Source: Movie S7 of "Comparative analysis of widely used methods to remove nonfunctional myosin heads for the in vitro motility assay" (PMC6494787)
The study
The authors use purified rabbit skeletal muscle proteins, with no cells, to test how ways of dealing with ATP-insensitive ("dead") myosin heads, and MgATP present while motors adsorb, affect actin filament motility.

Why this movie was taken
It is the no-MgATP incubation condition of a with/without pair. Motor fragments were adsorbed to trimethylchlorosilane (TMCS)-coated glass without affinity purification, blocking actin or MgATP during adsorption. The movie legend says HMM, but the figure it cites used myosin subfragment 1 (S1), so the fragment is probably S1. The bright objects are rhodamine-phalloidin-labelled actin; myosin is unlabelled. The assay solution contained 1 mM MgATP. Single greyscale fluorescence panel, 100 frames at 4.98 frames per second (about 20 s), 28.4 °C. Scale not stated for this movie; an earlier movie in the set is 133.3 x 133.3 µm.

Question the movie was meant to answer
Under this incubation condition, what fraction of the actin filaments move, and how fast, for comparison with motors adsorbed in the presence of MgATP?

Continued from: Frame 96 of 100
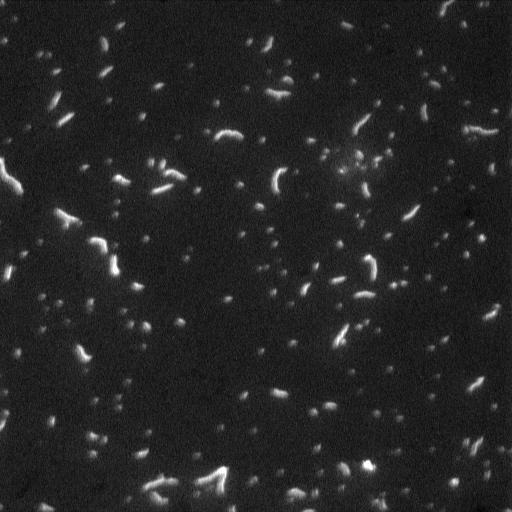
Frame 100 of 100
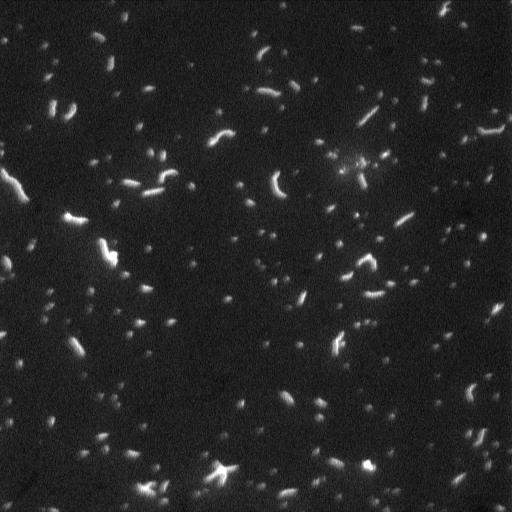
The working heads keep sliding most filaments to the movie's end without slowing. Right of centre, one filament is drawn round a sharp turn: its front arm lengthens and its rear leg shortens at about 3-3.5 µm/s, as expected of one polar filament.

At left, a bent filament straightens as it slides onto a rod. The rod's lower end keeps moving up while its top barely advances, leaving a compact body; a snag, turn or overlap would each fit. A small piece leaves below; a similar one ran onto the rod's top about 1 s before, so this is probably a crossing, though severing is possible.

Near the bottom, the inverted V becomes a four-armed star, which needs at least two crossing filaments. A bright dot farther right opens into a rod, while the compact bottom body and the dim remainder of the dot right of centre remain held. Dead heads evidently do not stop most actin here, but their number and any MgATP effect cannot be judged from this movie alone.

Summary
Myosin fragments, probably S1, adsorbed to the TMCS-coated glass cycle through MgATP-driven attachment, stroke and release, collectively sliding actin. A filament lacks steering of its own: heads capture its searching tip and draw the body along that path. Any dead heads would oppose this as tethers.

By 1.2 s most filaments were sliding in different directions, and they continued to 19.9 s at a median near 2.9 µm/s without rundown. Filaments turned through bends, square corners and a hairpin (10-11 s). Many apparent branches, folds and breaks were crossings, since pieces later left in opposite directions or had been seen running on beforehand; severing remains possible in some.

Some short filaments stalled, then escaped. One at upper left slid in, compacted at about 3 s, stayed put while a longer filament slid over it without delay, and moved off from 11 s. One at lower left was held against a stationary dot, as a rod, from 4 to 8 s. One right of centre was compact from about 8 to 13 s. One above and right of centre compacted at 13 s, began re-extending by 15-16 s and was free by 18 s. Right of the upper centre, a body held from 9 s shed a piece at 15 s. The dot right of centre shed a short piece at about 11 s, leaving a dimmer remainder. The brightest bottom body and several dots stayed throughout.

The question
Largely answered for this movie. Over 1 s windows about 12% of resolved objects stay put: about 17% of dots and 6% of objects longer than about 2.5 µm, the latter including compact bodies. So close to nine in ten move, though overlaps and the counting of dots shift the figure. Moving objects have a median speed of 2.9 µm/s (most 2-3.4), steady throughout, on the stated 133.3 µm field.

The MgATP partner (Movie S8), measured the same way, has a similar stationary share (11%; dots 17%, longer objects 2%) and a slower median of 2.4 µm/s. Extensive sliding therefore does not require MgATP during adsorption, and this pair shows no large gain in moving fraction from it. With one movie each, the speed difference cannot be assigned to MgATP. In Movie S1, with HMM and no treatment, about 47% stay put and the longest filaments slide at about 7 µm/s; the contrast fits a different motor fragment here, probably S1, but does not prove it.

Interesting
1. Stalls of several seconds reverse (frames 15-57, 22-50, 42-66 and 64-91). Tethers may break or release, or filaments may coil and be recaptured. The release is clear, the mechanism uncertain. Sparse polarity-marked actin, filmed faster while dead-head density is varied, could separate these.

2. A hazy patch right of the upper centre keeps several dim dots throughout (frames 1-100), and two stalls, from 9 s and from 13 s, lay beside it. It may be a local deposit of dead heads or aggregated protein; I am moderately sure of the association in place, unsure of the cause, and coincidence is possible. Labelled myosin and a map of stall positions, before and after blocking actin, would test it.

3. Short pieces slide nearly as fast as long filaments: the median is 2.6 µm/s for the smallest dots and 2.9-3.0 for most longer ones. Working heads may be dense enough that few heads limit neither speed nor contact, with tethering load low. Speed-length tracking across S1 densities and known dead-head fractions would test it.

